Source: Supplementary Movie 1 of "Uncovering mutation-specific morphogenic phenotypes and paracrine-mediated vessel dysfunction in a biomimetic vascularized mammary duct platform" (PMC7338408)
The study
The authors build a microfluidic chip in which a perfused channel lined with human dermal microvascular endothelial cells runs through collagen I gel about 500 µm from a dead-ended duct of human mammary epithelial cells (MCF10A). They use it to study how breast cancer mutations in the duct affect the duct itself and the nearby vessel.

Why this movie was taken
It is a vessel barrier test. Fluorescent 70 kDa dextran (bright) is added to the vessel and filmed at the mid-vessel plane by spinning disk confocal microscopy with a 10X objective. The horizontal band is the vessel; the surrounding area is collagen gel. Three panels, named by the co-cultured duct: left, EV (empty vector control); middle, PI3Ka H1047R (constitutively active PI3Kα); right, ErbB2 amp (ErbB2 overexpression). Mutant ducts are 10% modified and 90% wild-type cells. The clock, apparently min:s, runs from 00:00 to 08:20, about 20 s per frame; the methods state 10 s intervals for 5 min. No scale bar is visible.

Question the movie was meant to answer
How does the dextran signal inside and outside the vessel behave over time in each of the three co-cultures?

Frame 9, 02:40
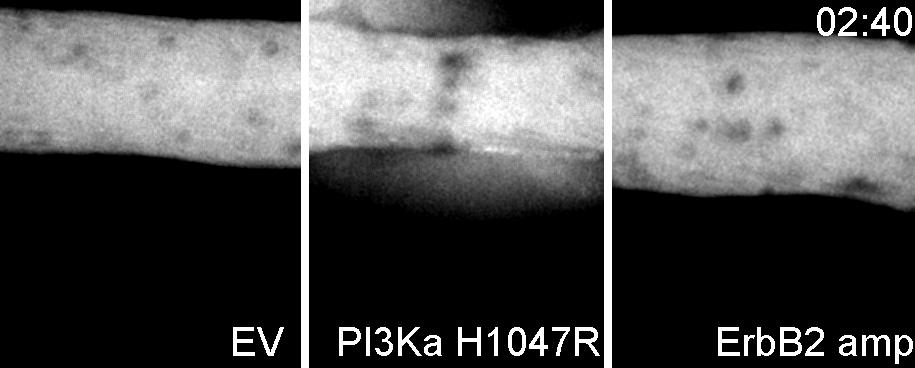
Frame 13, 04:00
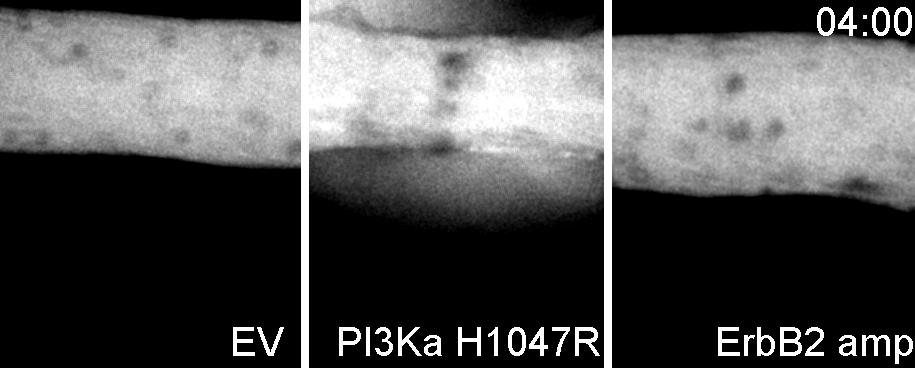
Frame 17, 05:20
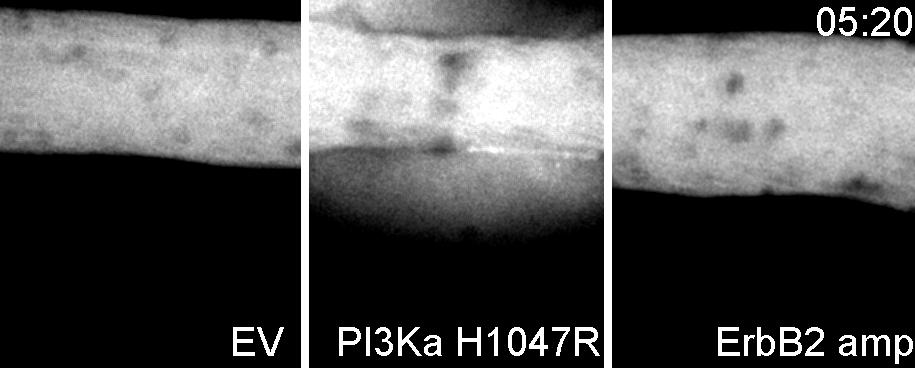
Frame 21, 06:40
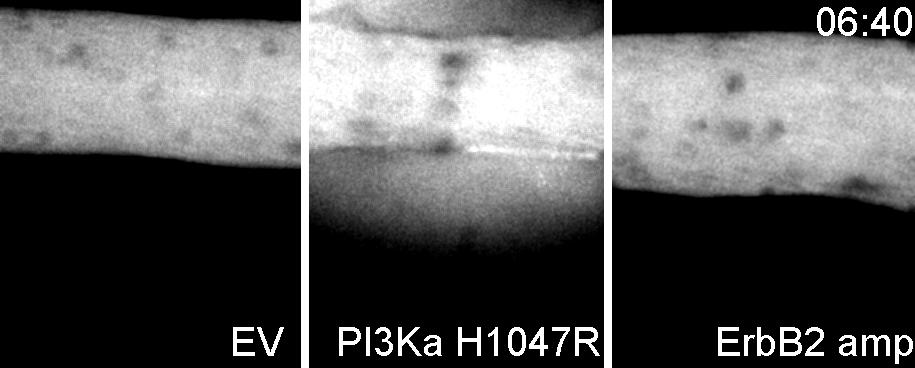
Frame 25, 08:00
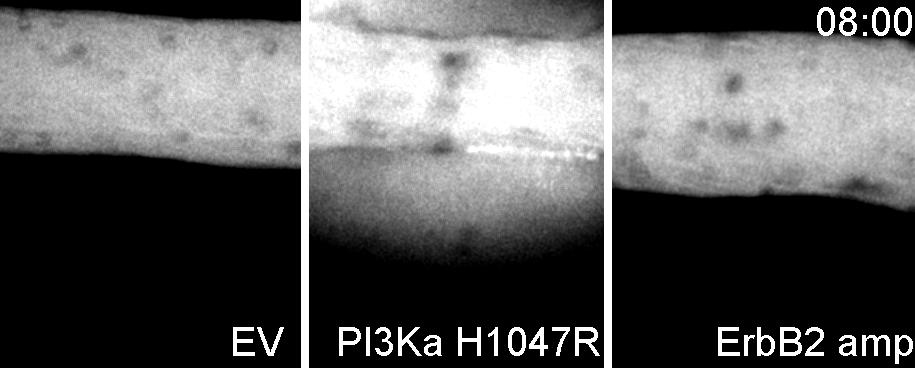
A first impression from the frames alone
A thin dextran-bright line builds along the wall and stops at a dark, probably cellular body. Seen: a faint line at the lower wall is clear by frame 9, then becomes brighter, longer and more continuous, with a beaded far end. From the later frames it starts abruptly at the dark body and stays thin while the gel beyond it fills diffusely. It outshines the adjacent lumen margin and saturates late. Free diffusion should not keep a thin line brighter than both neighbours. Inference: dextran may collect in a slit under lifted endothelium, be taken up by stressed or dying cells, or bind exposed matrix or debris. The sharp end at the cell suggests that an attached cell closes the slit. This could be a detachment mode of barrier failure, distinct from open junctions. Out-of-plane light and focus remain alternatives.

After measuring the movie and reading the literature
Leaky vessel wall brightens locally, cause unknown
In the one leaky lab-grown vessel filmed, a thin bright line of dye appears along the wall; its far, beaded end gains more dye signal than the gel beside it, but overlapping light may make up much of the rest and nothing shows that the vessel lining has lifted.

The decisive tests cannot be run: there is no wall label, z-stack, washout or second leaking vessel. One line was seen in the one leaking vessel. The EV and ErbB2 vessels hold their dye and so cannot serve as controls.

The line is real. Its contrast over the near stretch rises from -4 to about 30 grey levels, while the wall left of the dark body stays within -4 to 3. It starts near x 487 at frame 7 and reaches x 467-468, beside the dark body, by frame 17. Landmarks drift by at most 0.2 pixel. Clipping broadens the line late. Before clipping it beats the dim lumen margin but not clearly the open lumen.

It has two parts that behave differently. The far, beaded end brightens faster than the gel beside it in 12 of 12 columns, against 0 of 27 on the left wall, mostly after frame 12. This suggests that some dextran signal builds up there. Against it, the count falls to 9 of 12 when gel further out is the reference, and the far strip does not outpace the brighter central gel (0.95), because gel at this end fills slowly. Binding, uptake and lodged particles all fit; none was tested.

The near stretch was already a bright shelf at frame 1 and then follows the gel like the ordinary left wall (median rates 0.87 and 0.88). A large build-up along the whole stretch is therefore unlikely. My first account, that overlapping lumen and gel light explains it fully, did not hold: with an independently placed wall edge it gives a ridge of 15 against 25.5, adequate in 3 of 6 columns. A narrow excess over the nearest gel appears in 5 of 9 columns early and 3 of 9 later, against 0 of 18 on the left. Small local retention, or a pocket partly filled before filming, remains possible.

Lifted endothelium closed by an attached cell is not shown. No wall movement is visible, and a dye-excluding or light-blocking body would produce the same sharp end.

The paper reports the leak and weakened VE-cadherin junctions. Its four main figures, supplementary text and searched files do not mention the line. Nearest in kind is tracer deliberately captured under endothelium to mark leak paths; endothelial peeling with leak is also known. What is left as new is small: an unplanned local dye excess at one leaking wall, of unknown cause. Detachment as a new mode of failure is untested.

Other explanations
(1) Slit under lifted endothelium closed by an attached cell: about 15%. For: sharp left end beside the dark body; signal near but not clearly above open lumen. Against: no visible wall movement (drift at most 0.2 px); weak middle; a slit open to the lumen should fill fast, not follow gel for 8 min (inference). Lifting is untested. A dye-excluding or light-blocking body gives the same edge.
(2) Binding, debris or uptake along the whole line: about 25%. For: far columns 12 of 12; near narrow excess 5 of 9 then 3 of 9. Against: near median rate no higher than left wall. Stressed or dying cells: no marker, untested.
(3) Overlap for the WHOLE line: about 15%. Against: far segment 0 of 4 columns explained with an independent edge.
(4) Drift or gross refocus alone: about 5%; landmarks stable. A tilted wall is not excluded.
(5) Saturation or display scaling alone: about 5%. The ridge is clear by frames 9-14 with 0-5% of strip pixels saturated; late width is inflated.
(6) Passing debris: a one-frame spot near x 510, frame 10 may be one; the line persists.
Percentages overlap, because segments may differ in cause.

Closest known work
Nearest: PMC8698539 (passages opened). Same: tracer accumulating beneath endothelium marks where it crossed. Differs: engineered avidin-biotin binding in an impermeable chip. Left as new: at most an unplanned local dextran excess at one leaking collagen-vessel wall, cause unknown.
PMC7338408 (source, opened): same leak, no wall line found.
PMC8443302 (passages opened): same kind of assay; matrix dextran nearly equals lumen within 100 s in static vessels; no wall line in passages read.
PMC11150252 (passages opened): venom peels endothelium from matrix in a vessel chip, with dextran leak; so detachment as a failure mode is known, but there it was seen directly.
Searches read titles and abstracts only and gave no paper describing this line.

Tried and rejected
Withdrawn: the claim that overlap fully accounts for the near segment. It rested on a hand-chosen boundary; with an independent edge it gives 15 of 25.5 grey levels. With the hand-chosen boundary the far segment is also mostly missed (8 or less at y 146-150, up to 25 at y 152, against 38).
Slope-test control: the test detects a synthetic +10, +20 or +40 by frame 17 as 0.96, 1.05 or 1.24, from 0.84, so a slope below 1 does not by itself exclude retention; comparison with the left wall (0.88) is needed.
Near slopes by region: tip 1.03, core 0.92, whole 0.84; tip excess 13-19 at frames 16-17 goes against pure overlap there. Intervals in a check sample columns, not vessels.
First excess statistic was noisy (left-wall SD about 6). Left-wall edge gradient fell 17.4 to 9.9 as gel filled; not a focus test. Whole-crop registration gave 0.75 px, biased by gel filling. Spots in gel below the far segment do not outpace gel on average (0.90, 0.77). Late line-versus-lumen ranking rejected because both clip.

